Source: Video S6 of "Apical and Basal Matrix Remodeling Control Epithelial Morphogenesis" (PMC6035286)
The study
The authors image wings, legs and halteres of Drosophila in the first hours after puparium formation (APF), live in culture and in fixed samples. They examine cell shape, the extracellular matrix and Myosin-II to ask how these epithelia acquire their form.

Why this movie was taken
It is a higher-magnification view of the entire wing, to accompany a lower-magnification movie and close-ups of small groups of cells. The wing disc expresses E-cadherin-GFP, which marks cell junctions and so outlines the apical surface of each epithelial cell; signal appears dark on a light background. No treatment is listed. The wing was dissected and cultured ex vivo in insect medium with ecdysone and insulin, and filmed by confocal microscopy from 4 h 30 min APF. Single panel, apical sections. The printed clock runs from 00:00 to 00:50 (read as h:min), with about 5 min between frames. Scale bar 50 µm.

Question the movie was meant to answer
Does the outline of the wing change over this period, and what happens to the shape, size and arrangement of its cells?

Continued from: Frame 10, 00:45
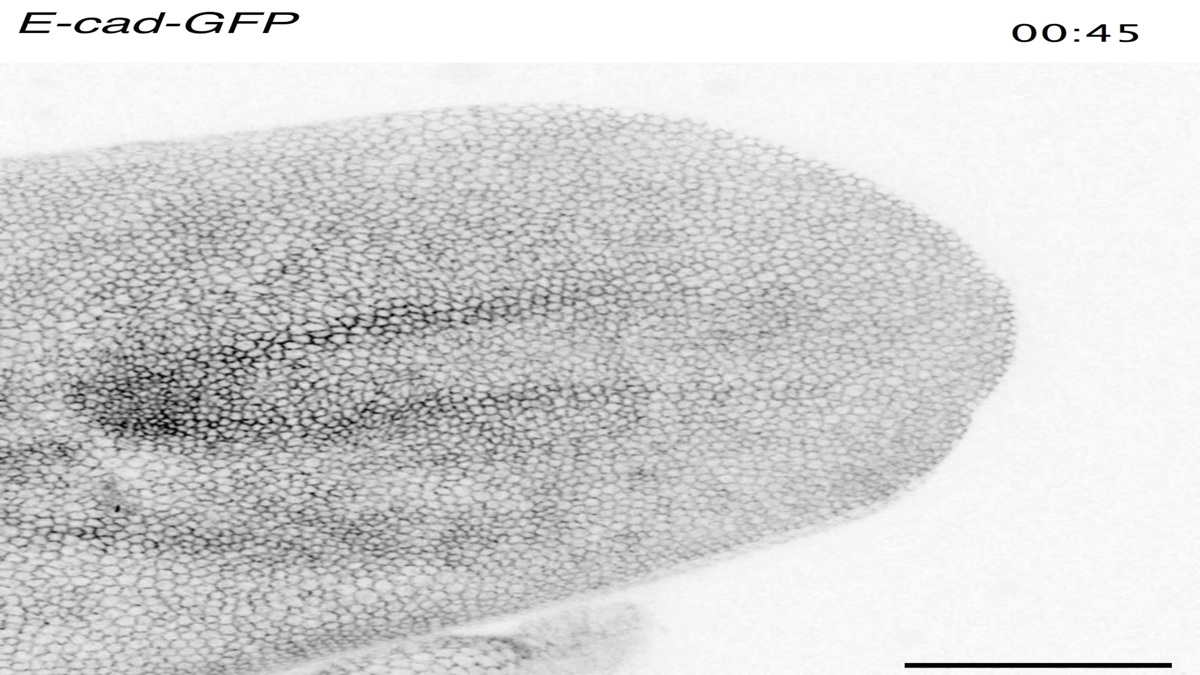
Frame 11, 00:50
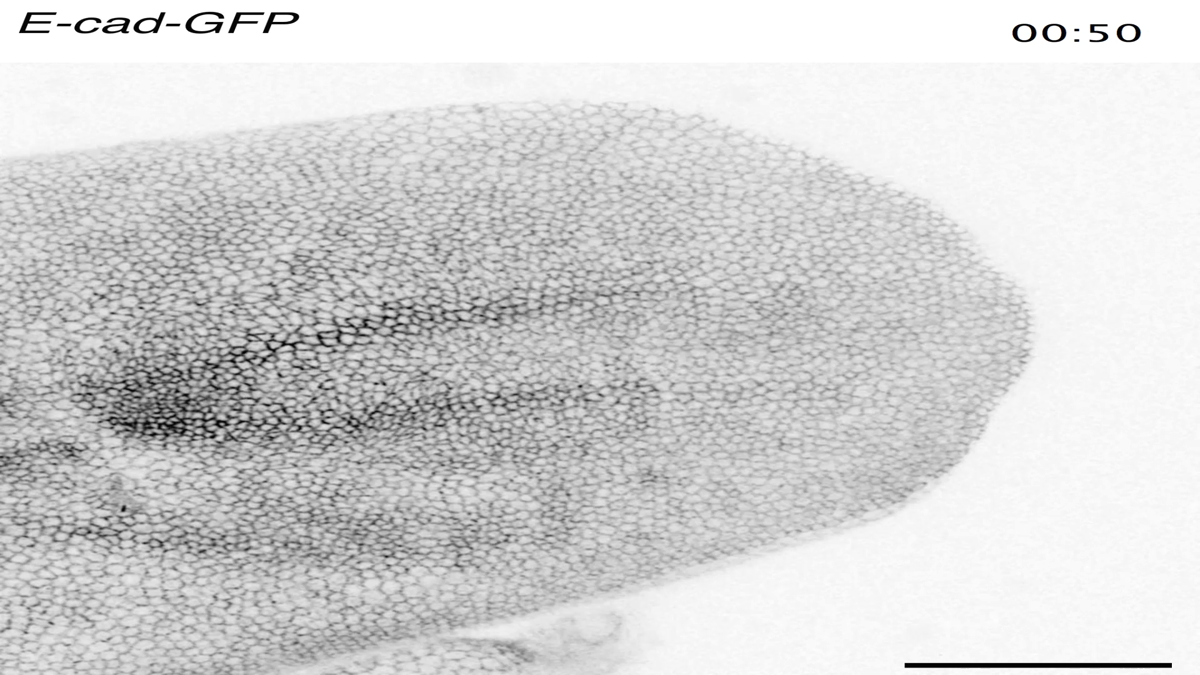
The distal blade is still stretching gently along its proximodistal axis. The tip advances about 3 µm, distal cells about 2–2.5 µm, and proximal tissue only 1.1–1.3 µm. Displacement that increases toward the tip fits distributed tissue strain on top of bodily drift, though a contribution from the curved rim is not excluded. The blade does not visibly narrow in this step. Distal apices stay enlarged, by about 18% to 30% since 00:25 toward the tip, whereas those near the hinge keep their original size, so cell spreading accounts for much of the distal lengthening.

The tip becomes slightly more pointed as the dent beside it persists, so the margin still advances unevenly. The flap fades and recedes slightly again, so retraction of the shed covering had only paused.

Since the hood came off, the tip has gained nearly 15 µm, of which about 4 µm is drift, and the distal third has lengthened by 15–20%. The part nearer the hinge has narrowed by roughly 7%, mostly in the first 15 minutes. Proteolysis of matrix, which other work shows is needed for wing expansion at this age (PMC7063672), could permit such spreading, but this movie shows neither matrix nor myosin. No divisions are resolved, and at most a few possible neighbour exchanges appear, at the limit of resolution.

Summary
Early in metamorphosis, the wing blade slips out of a covering sheet and then lengthens as an epithelium held together by E-cadherin junctions. The cover is most likely the peripodial epithelium, which is known to leave the wing at about this age (PMC7063672, PMC11637009). Protease remodelling of matrix is needed for wing expansion in other work (PMC7063672); neither matrix nor myosin is visible here.

From 00:00 to 00:20 the rim of this translucent hood moves distally over the blade in steps of roughly 6–20 µm. The same blade cells are seen first beneath it and then clear of it, while from 00:05 the tissue itself hardly moves. The covered tip is pulled in and narrows. Between 00:20 and 00:25 the hood comes off, and the tip springs forward by about 9–10 µm and broadens. A flap of wide-apex cells along one flank is probably the shed hood, and it retracts.

From 00:25 to 00:50 the tip advances nearly 15 µm, about 4 µm of it drift. The distal third lengthens by 15–20%, and its apices enlarge. No division is resolved.

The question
The outline changes in two ways. A covered, tapering tip (00:10, 00:20) becomes a broad, rounded one when the hood leaves (00:25), then extends and grows slightly more pointed (00:40, 00:50). The first change is release from a cover, not growth; the second is deformation of the tissue.

After 00:25 most cells can be followed. Apices grow by about 18% in the distal blade and 30% near the tip, by a few per cent at mid-blade, and not at all near the hinge. The proximal half narrows by roughly 7%, mostly before 00:40, though slight roll could add to this. Arrangement is largely conserved: a few possible neighbour exchanges appear at the limit of resolution, so a small role is neither shown nor excluded. Companion close-ups from this study are presented as showing exchanges and rosettes at this stage. Before 00:25 the hood and the jumps prevent such measurements. Height is not visible, curvature may inflate distal areas, and the stretched frame makes absolute cell elongation unreliable.

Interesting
First, the hood seems to hold the tip in. The end recedes and narrows while covered, freed flank cells move outward at 00:20, and the tip recoils at 00:25. The sequence is clear; the constraint is inferred, and handling could contribute. A lower-magnification companion film also shows a hood lost from the tip within one interval. Cutting the hood with a laser while imaging its myosin would test whether it squeezes the blade and pulls itself off.

Second, extension and apical enlargement after 00:25 share one gradient, strongest toward the tip. The distal matrix may loosen first, or the last region to be uncovered may simply be relaxing from compression. I am fairly confident of the gradient and not of its cause. Tracking cells in three dimensions with a matrix marker, in wings freed of the hood early, would separate these.

Third, E-cadherin-rich longitudinal bands converge on a proximal patch of very small apices, which persists. They could be prospective veins and a stiff or contractile anchor, or simply folds. The pattern is clear, its function a guess. Vein markers, cross-sections, myosin imaging and laser ablation would test it.

